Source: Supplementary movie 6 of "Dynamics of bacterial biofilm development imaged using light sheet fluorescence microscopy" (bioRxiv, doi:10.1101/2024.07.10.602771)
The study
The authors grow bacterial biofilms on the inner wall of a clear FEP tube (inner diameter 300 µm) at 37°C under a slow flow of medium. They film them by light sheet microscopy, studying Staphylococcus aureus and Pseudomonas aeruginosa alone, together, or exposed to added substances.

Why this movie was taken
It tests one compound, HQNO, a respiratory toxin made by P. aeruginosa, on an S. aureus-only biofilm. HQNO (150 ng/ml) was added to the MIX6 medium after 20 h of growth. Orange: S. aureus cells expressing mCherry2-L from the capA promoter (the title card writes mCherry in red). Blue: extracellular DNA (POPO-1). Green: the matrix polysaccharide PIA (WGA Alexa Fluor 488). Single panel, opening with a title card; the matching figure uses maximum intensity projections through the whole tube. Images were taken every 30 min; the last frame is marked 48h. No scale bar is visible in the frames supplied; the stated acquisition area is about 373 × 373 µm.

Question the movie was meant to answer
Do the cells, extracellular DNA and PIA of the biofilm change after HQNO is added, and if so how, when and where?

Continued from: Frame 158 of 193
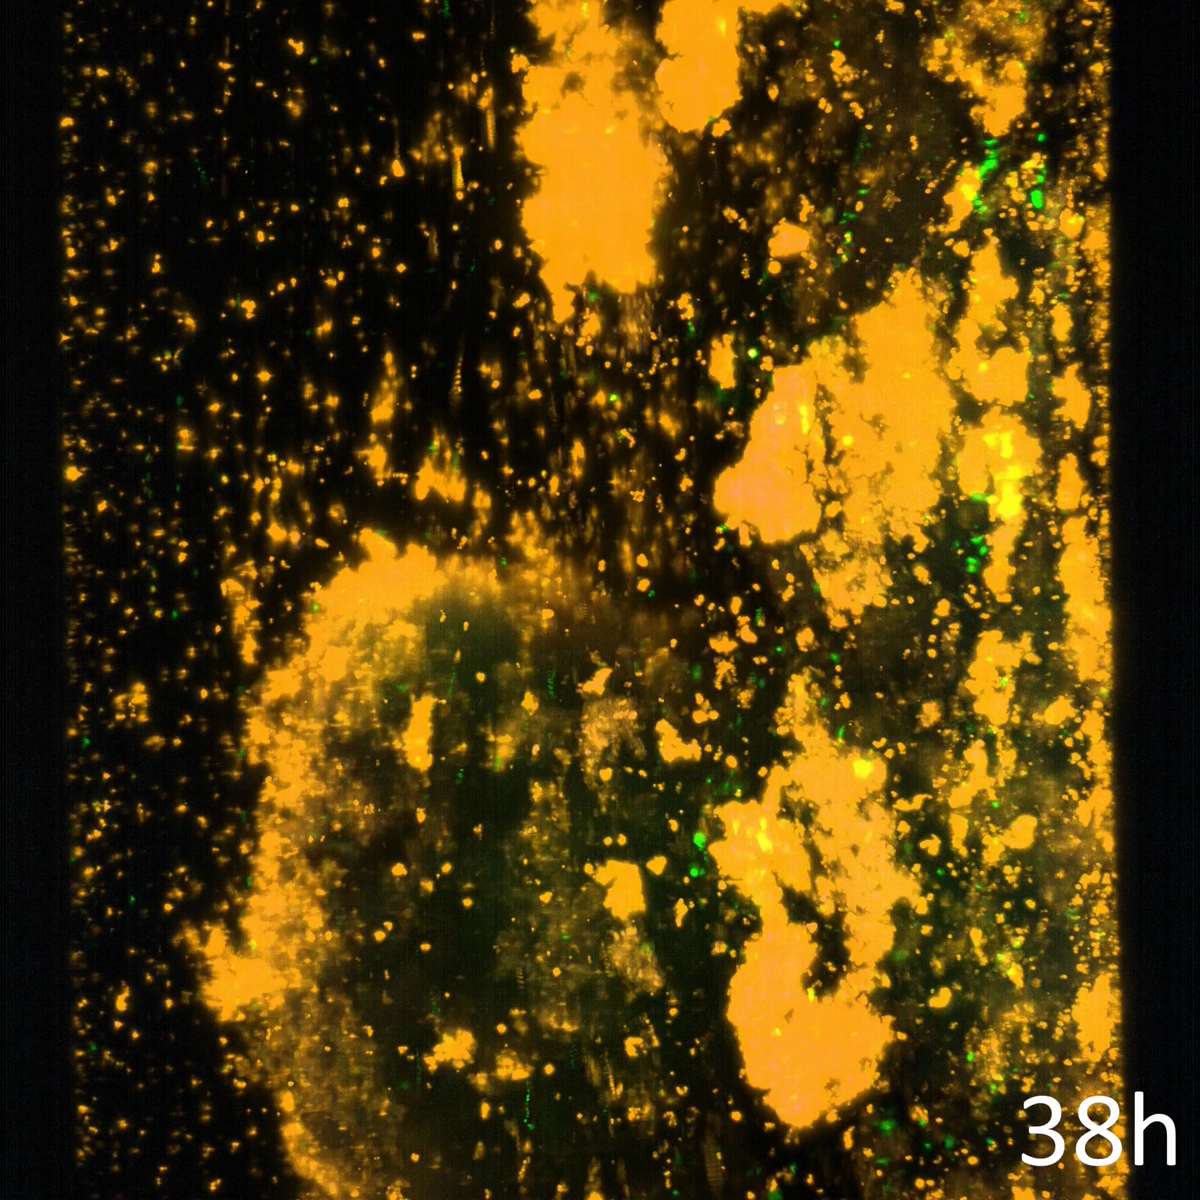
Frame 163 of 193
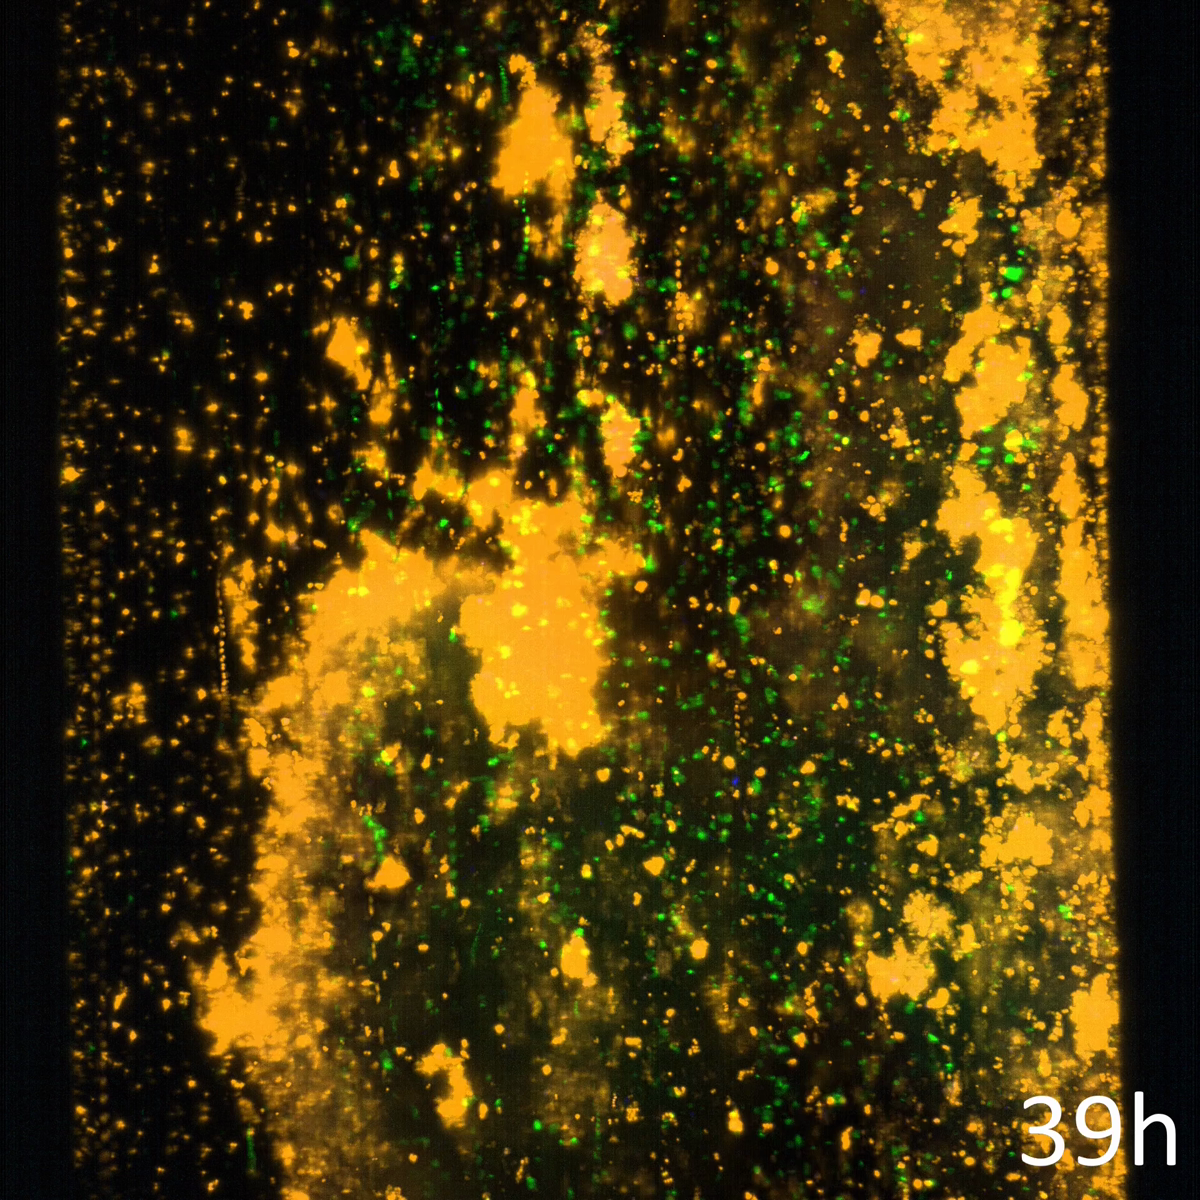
*Staphylococcus aureus* loses its largest travelling masses in a sudden clearance after a slow approach. At first they advance only about 20 µm or less. Then a cohesive mass about 75 µm wide and 125 µm long fills the wall colony's border, probably formed by crowding and merging, and the looped aggregate moves about 50 µm downstream. By the next time point both are gone. Once grip fails, export is fast, while the main colony's open-wall rim stays put. Another mass, probably the one from upstream after a roughly 130 µm jump, now overlaps that colony's upstream edge; whether it is lodged is unclear. The WGA-rich wall packet creeps about 35 µm.

In that last step, small WGA-positive bodies lacking mCherry2-L appear across the vacated lane and main colony. That is too abrupt for growth; they could be shed matrix, non-expressing cells or lectin aggregates, possibly partly uncovered by the mass's departure. Isolated POPO-1 spots are no DNA burst, about 19 h into HQNO.

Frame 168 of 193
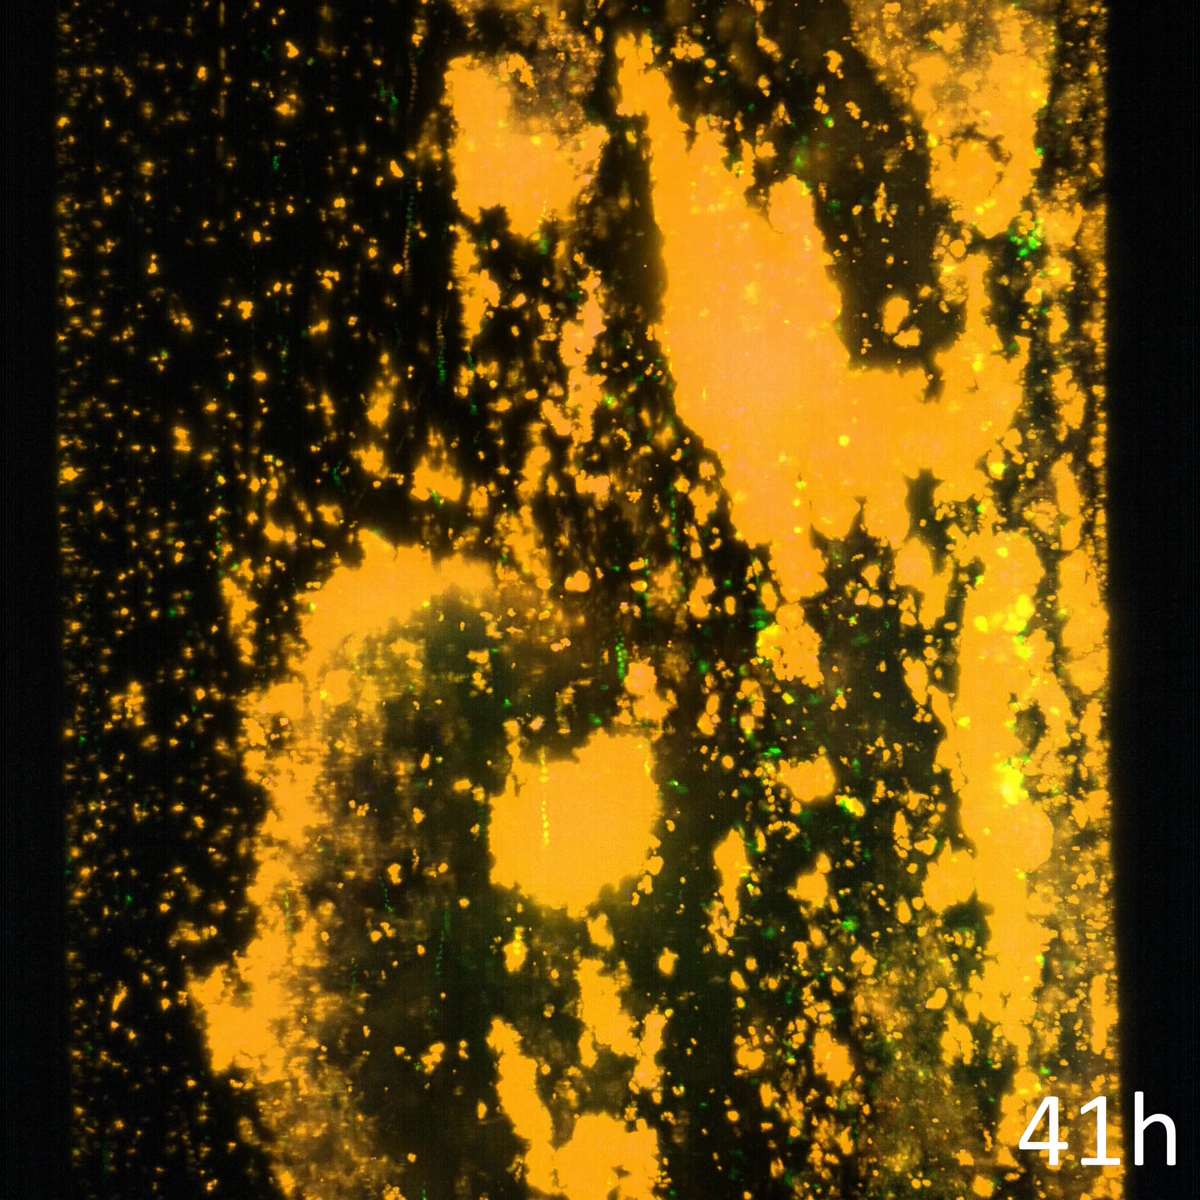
*Staphylococcus aureus* sends down another wave of biofilm, preceded by a passing shower of WGA-positive material. The small mCherry2-L-negative bodies multiply through 40 h, speckling the travelling mass and main colony, then mostly vanish by 41 h, even where no new mass hides them. Such rapid turnover suggests loosely held matrix, wall debris or lectin aggregates washing through, rather than lasting PIA production. Rescaling may exaggerate the drop.

By 41 h a cohesive mass about 110 µm wide and 160 µm long has appeared beside the wall colony within one time step, so it was probably torn loose upstream. Small clumps crowd around and downstream of it, perhaps fragments, and the wall colony's border fills into a nearly continuous column.

The mass at the main colony's upstream edge was not firmly lodged: it slides about 50 µm, at 15-20 µm per step, leaving the rim intact. About 21 h into HQNO, POPO-1 shows no clear burst; the new mass's faint tint could be carried DNA or channel overlap.

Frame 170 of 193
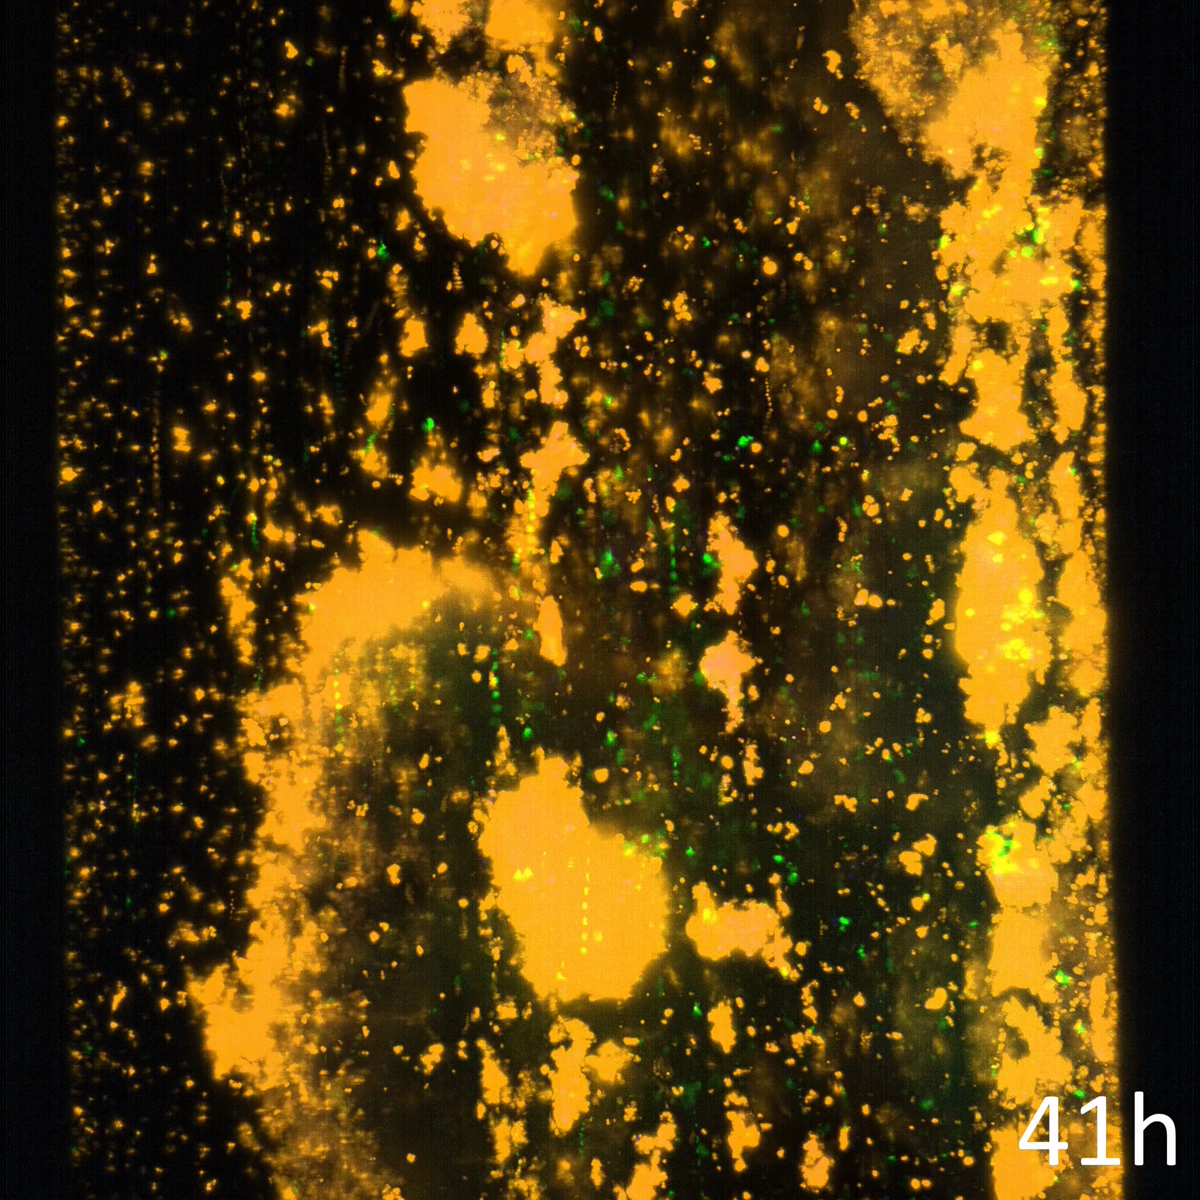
*Staphylococcus aureus* exports its newest and largest mass within one time step. The roughly 110 by 160 µm aggregate beside the wall colony is gone by late 41 h, leaving scattered small clumps, faint mCherry2-L haze and WGA-positive specks in its lane. No remnant of comparable size remains, so it was probably swept away largely intact, or broke up and cleared between scans. It had little lasting grip here.

The remaining biofilm shows graded anchorage. The wall colony's border column splits into segments, and one WGA-rich patch appears about 20 µm further downstream. The mass over the main colony advances more at its leading edge than its trailing edge, lengthening from about 55 to 75 µm, which suggests stretching or fusion with a neighbour, since division is too slow. The upstream mass shifts only 10-15 µm.

The main colony's open-wall rim stays put. About 21 h into HQNO, this large loss occurs without a visible POPO-1 burst, consistent with mechanical failure more than lysis, though HQNO's contribution remains unproven.

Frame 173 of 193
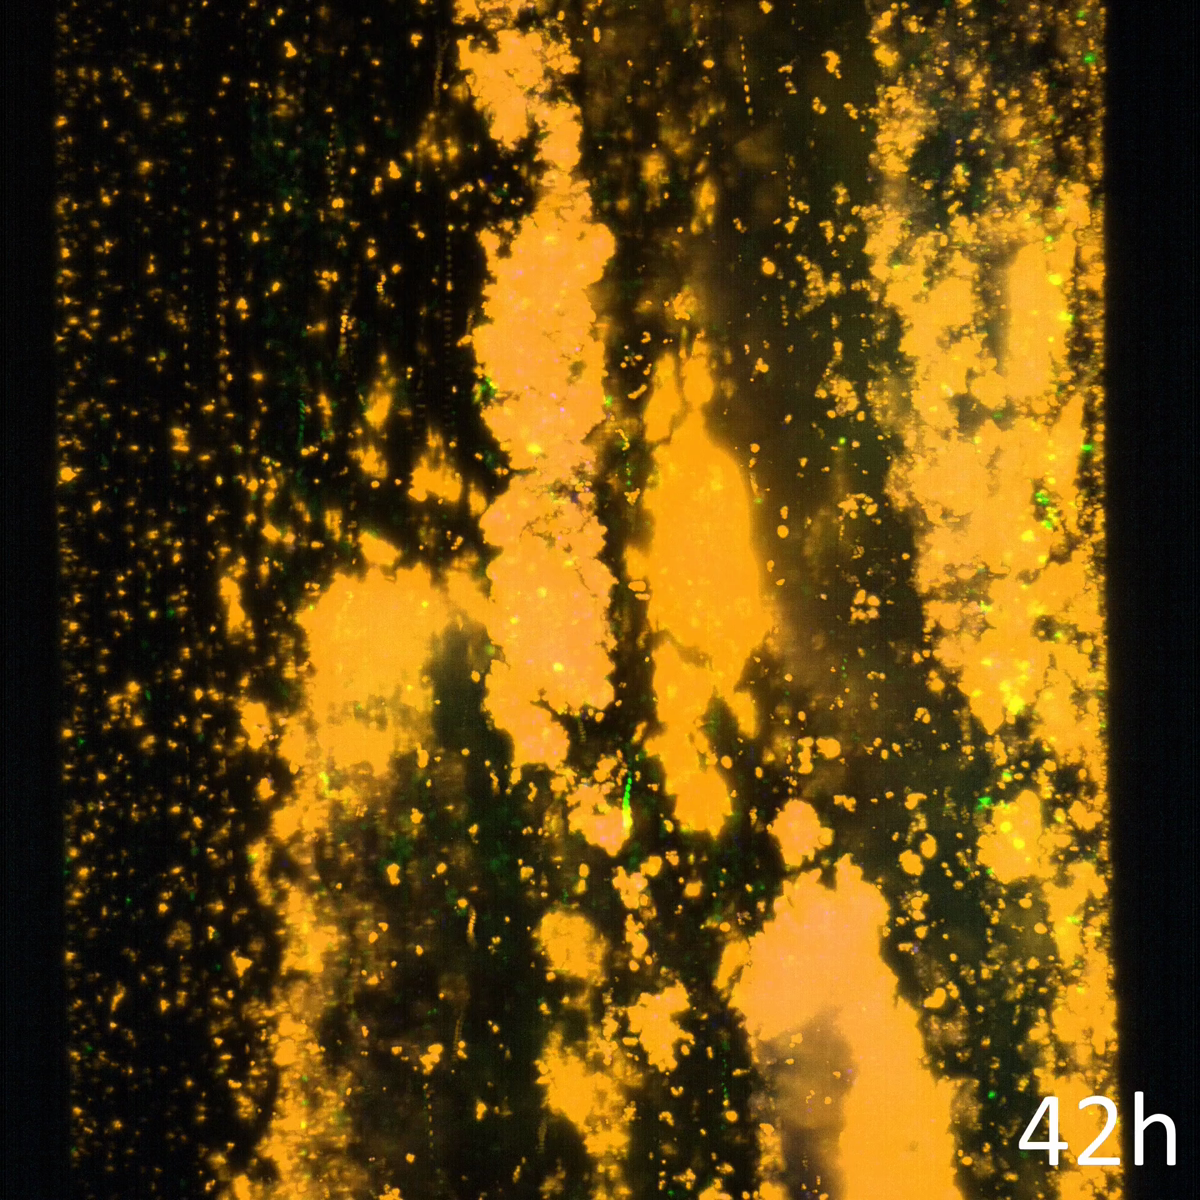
*Staphylococcus aureus* now loses part of an anchored edge as well as its travelling masses. The main colony's open-wall rim survives the first step, but by the current 42 h frame its bulge is gone, its edge there has retreated about 20 µm and the remainder is patchier. Probably a piece was peeled off or dragged along, so even this edge yields. The change comes about 5.5 h after the 37 h recoil, the same spacing as the earlier disturbances, so a flow interruption may have contributed; small clumps fixed to the open wall stay in place.

The transit wave also grows. The mass over the main colony slides about 45 µm, then leaves. A new mass arrives beside it with a frayed clump ahead, then these are replaced by a column about 225 µm long and a tapered aggregate, while another large mass spans the downstream edge. Upstream, the wall colony thins as its border suddenly broadens, suggesting sliding or redeposition.

Faint POPO-1 haze around the frayed clump disappears with it, favouring carried DNA over a lasting, colony-wide release. WGA specks decline again. About 22 h into HQNO, cohesion outlasts adhesion; HQNO's role remains unproven.

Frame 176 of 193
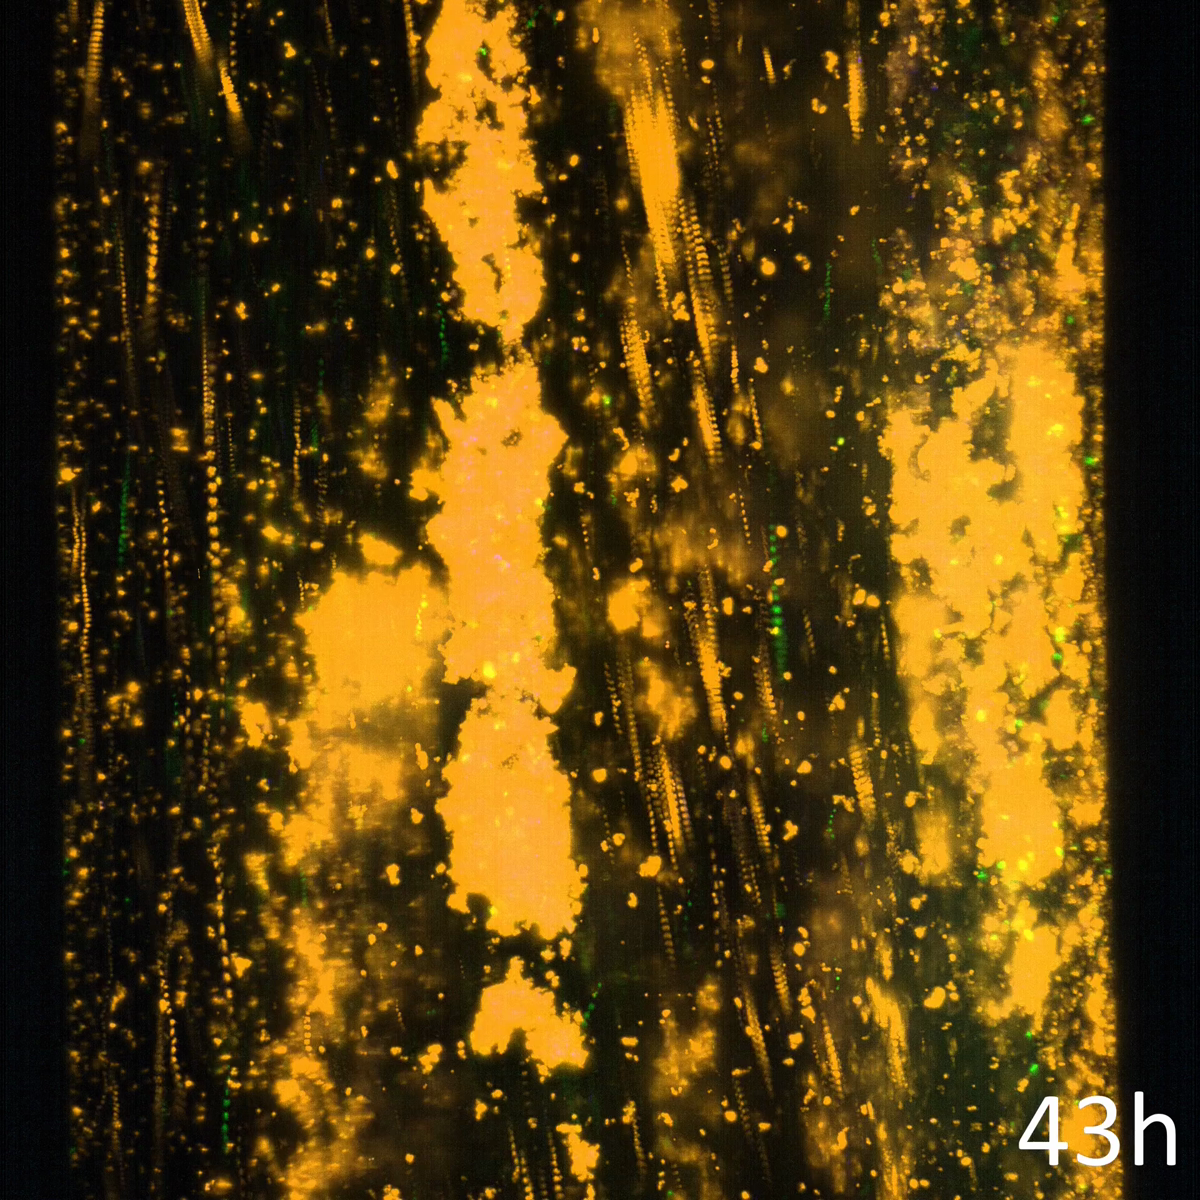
*Staphylococcus aureus* now exports cells in two modes: large matrix-bound masses that leave or slide, and a new shower of small suspended clumps. The tapered aggregate and the downstream mass are both gone by the first step. The column beside the main colony stretches as it slides: its upstream end advances about 20 µm and its downstream end about 40 µm. By the current frame it has moved roughly another 35 µm, lies about 15–20 µm nearer the colony, and necks into at least three segments. Thinning at weak points fits, though new upstream material may have joined it.

In the same last step much of the wall colony's dense layer moves about 35 µm downstream, leaving sparse clumps upstream, while some clumps near the wall's margin stay exactly in place. Much of that colony is therefore a slipping sheet over a smaller anchored fraction.

Numerous dashed mCherry2-L tracks appear across the tube, probably clumps drifting during the scan. Upstream break-up or a flow change could cause both events. The main colony's remaining body stays put. About 23 h into HQNO, POPO-1 and WGA show no broad rise, so dispersal proceeds without a visible DNA burst.

